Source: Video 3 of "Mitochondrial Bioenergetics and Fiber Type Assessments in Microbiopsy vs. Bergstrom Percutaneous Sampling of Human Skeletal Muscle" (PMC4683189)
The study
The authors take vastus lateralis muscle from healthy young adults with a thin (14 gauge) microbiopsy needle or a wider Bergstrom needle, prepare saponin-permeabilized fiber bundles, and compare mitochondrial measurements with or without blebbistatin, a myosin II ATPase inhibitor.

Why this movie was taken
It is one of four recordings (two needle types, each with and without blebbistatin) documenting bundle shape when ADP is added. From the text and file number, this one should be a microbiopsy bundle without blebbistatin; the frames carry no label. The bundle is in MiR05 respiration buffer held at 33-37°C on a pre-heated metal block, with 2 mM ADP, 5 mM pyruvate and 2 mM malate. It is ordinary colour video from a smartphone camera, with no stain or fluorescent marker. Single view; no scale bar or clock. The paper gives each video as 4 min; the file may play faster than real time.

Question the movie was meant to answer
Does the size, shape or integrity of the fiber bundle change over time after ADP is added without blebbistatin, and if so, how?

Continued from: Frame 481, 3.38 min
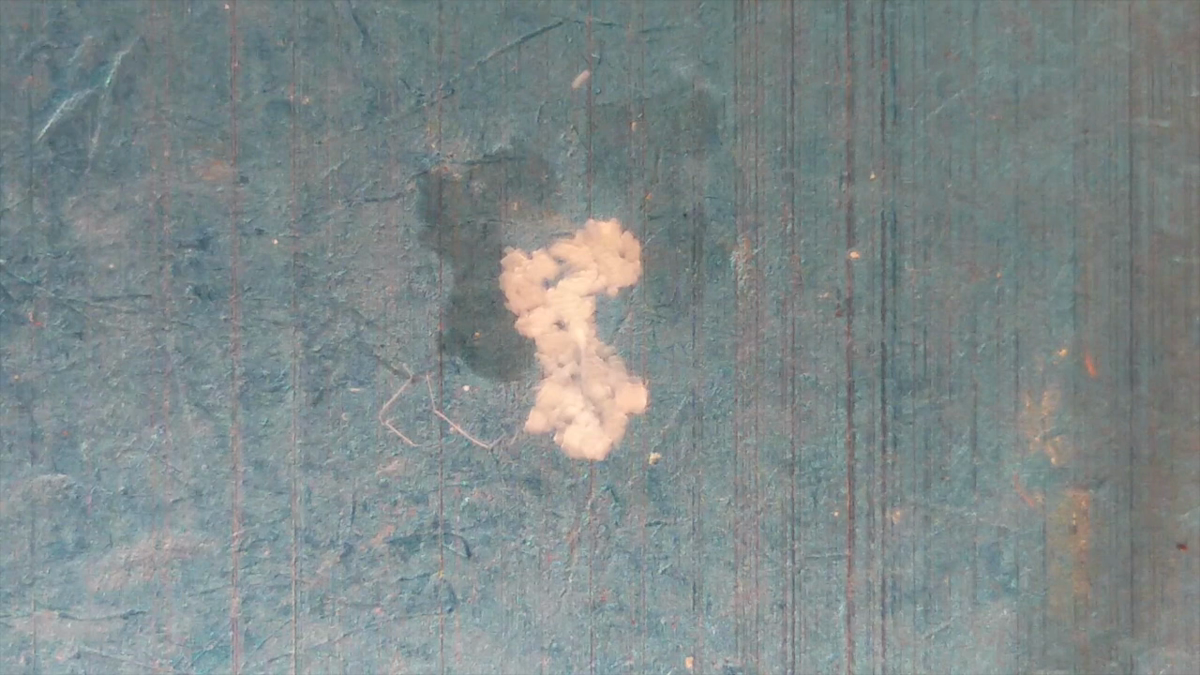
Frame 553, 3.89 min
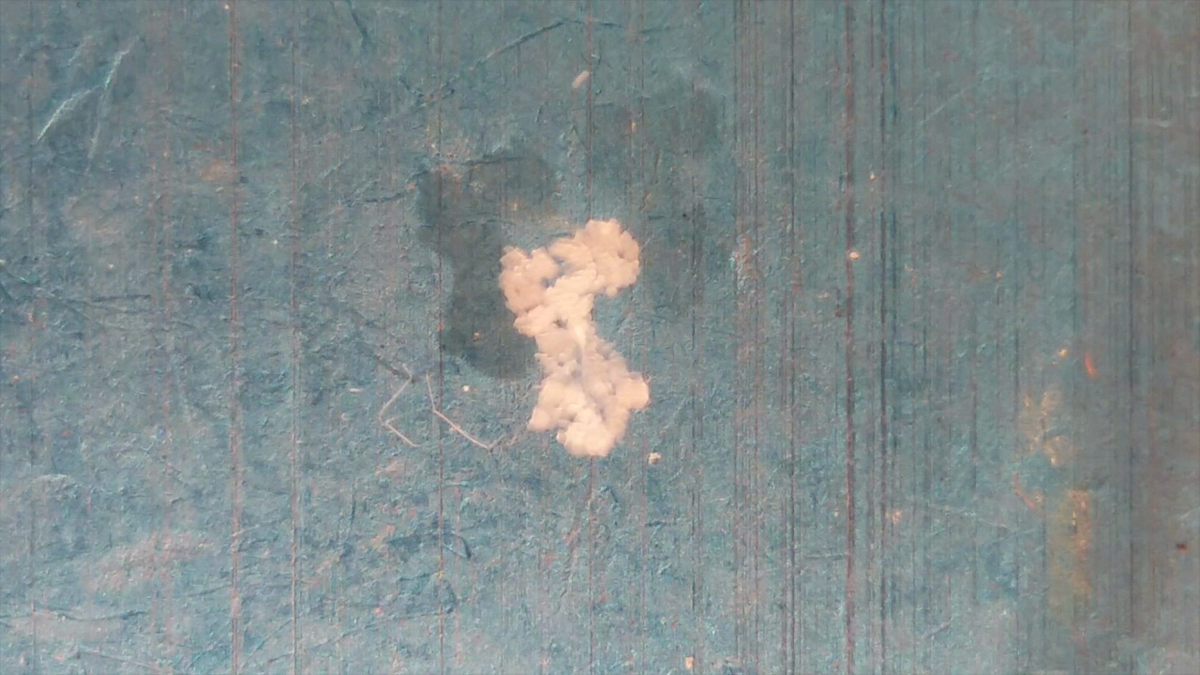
The permeabilized bundle is still drawing in near the end of the recording, losing roughly another 1.3% of its length over about 30 seconds. The far end of the lower lobe rises and its corner beside the loose strand retracts, while the opposite corner shifts a trace outward. The strand stays put and the waist moves less than the lobe, so the lower lobe is swinging sideways as it is pulled in, rather than compacting evenly.

Total shortening from the longest shape is now between 11 and 12%, gradual throughout, with no contracture or recoil. The waist and the upper gap remain and no fibers detach, so the bundle has become modestly smaller without visibly losing integrity. Continued creep suggests that, if myosin drives it, ATP supply has not failed. Millimolar ADP probably outlasts four minutes of respiration by so little tissue, although the bath volume is unknown. Passive creep remains possible, and comparison with the matching blebbistatin bundle is the better guide to the two.

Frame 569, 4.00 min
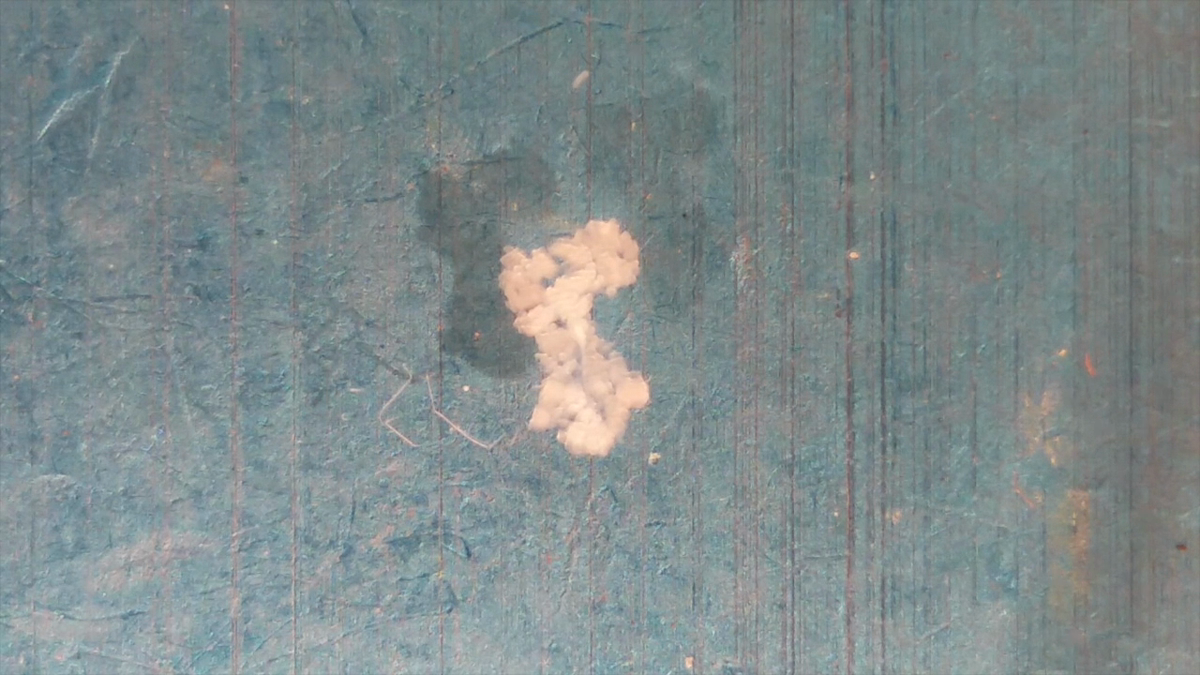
The permeabilized bundle shows no clear shape change over these last seven seconds or so: its lobes, waist, gaps and fiber tips stay in place, and nothing detaches. At the recent pace it would lose only about a quarter of a percent of its length, so slow creep may be continuing almost unseen.

The bundle therefore ends the recording about 12% shorter than at its longest, but only about 6% shorter than in its first unobstructed view just after delivery, because it lengthened before it contracted. It has not sprung back, although this says little about cross-bridges: skinned fibers re-extend mainly when stretched, or when compressed well below slack length, and friction would resist any weak recoil.

Without blebbistatin, then, ADP was followed by about half a minute of lengthening and then slow, partial shortening rather than rapid contracture or break-up. Myosin cycling on mitochondrial ATP is a probable cause, but passive creep is not excluded, and one bundle without an ADP-free control cannot show that ADP was responsible. Outline also cannot show damage to sarcomeres or mitochondria.

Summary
Saponin opens the sarcolemma, so bath ADP can reach the mitochondria, which should phosphorylate it using pyruvate and malate. The ATP can fuel myosin, while ADP-bound and rigor cross-bridges may help activate thin filaments despite low calcium; in permeabilized heart muscle, ADP raises tension at relaxing calcium (PMC9737397).

The drop containing ADP merged with the bath by about 0.07 min, and inflow swung the bundle. The bundle narrowed as the flow died, then lengthened by about 7% from 0.15 min to a plateau near 0.6 min, by recoil of teased fibers or release of rigor cross-bridges. Within seconds of that plateau it began drawing in, at about 4.5% of its length per minute until 2.0 min and about 2-3.5% per minute afterwards, continuing through 3.89 min. It ends about 12% shorter than at its longest and about 6% shorter than in its first clear view at 0.07 min. Maximum width falls by about 15% and projected area by about 18% from the plateau. Slow myosin cycling is the probable cause, but oxygen use, ATP and force were not measured.

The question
Yes: without blebbistatin, the bundle first lengthens slightly and then slowly becomes smaller and more compact after ADP. The frames at 0.61, 1.48, 2.55 and 4.00 min show progressive shortening, blunter fiber tips and a rounder outline. Narrowing is clear by 1.48 min and nearly complete by 2.55 min. Gross integrity is kept: the two lobes stay joined and no fibers visibly detach after delivery, although damage to sarcomeres or mitochondria would not show.

The companion recordings, whose identities are also inferred, help with the cause. From 0.6 min on, the probable microbiopsy bundle with blebbistatin loses only about 2% of its length, though about 11% of its projected area. The probable Bergstrom bundle shortens by about a third without blebbistatin and spreads by about a fifth with it. This favours myosin for most of the shortening here. It is still one bundle per condition, with no ADP-free control, so the role of ADP itself is untested. The 0.00 min frame is a poor baseline, because the pipette and drop hide the tissue.

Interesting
First, projecting fiber ends become short and blunt between 0.49 and 1.48 min. Active shortening of individual cut fibers would explain this better than sliding of whole fibers. I am moderately confident in the change, less in its cause. Sarcomere-length imaging of teased single fibers, with and without blebbistatin, would test it.

Second, the bundle does not compact evenly. The cleft in the lower lobe closes by 1.5 min while the gap in the upper lobe opens to more than twice its area at 0.61 min, and near 3.3 min the waist, nearly stationary just before, starts moving with the lower lobe. Fibers pulling in different directions against uneven grip on the surface could do both. Confidence is good for the movements, low for the cause. Tracking surface beads on bundles free of the surface would help.

Third, the probable blebbistatin-treated microbiopsy bundle also loses about a tenth of its projected area. Residual myosin activity is possible, since blebbistatin is inactivated by blue light (PMC12031883) and these bundles were filmed in the open; settling, thickening toward the camera or evaporation on the warm block could also contribute. This is speculative. Side-view imaging, filming under long-wavelength light and a humidified, ADP-free control would distinguish them.

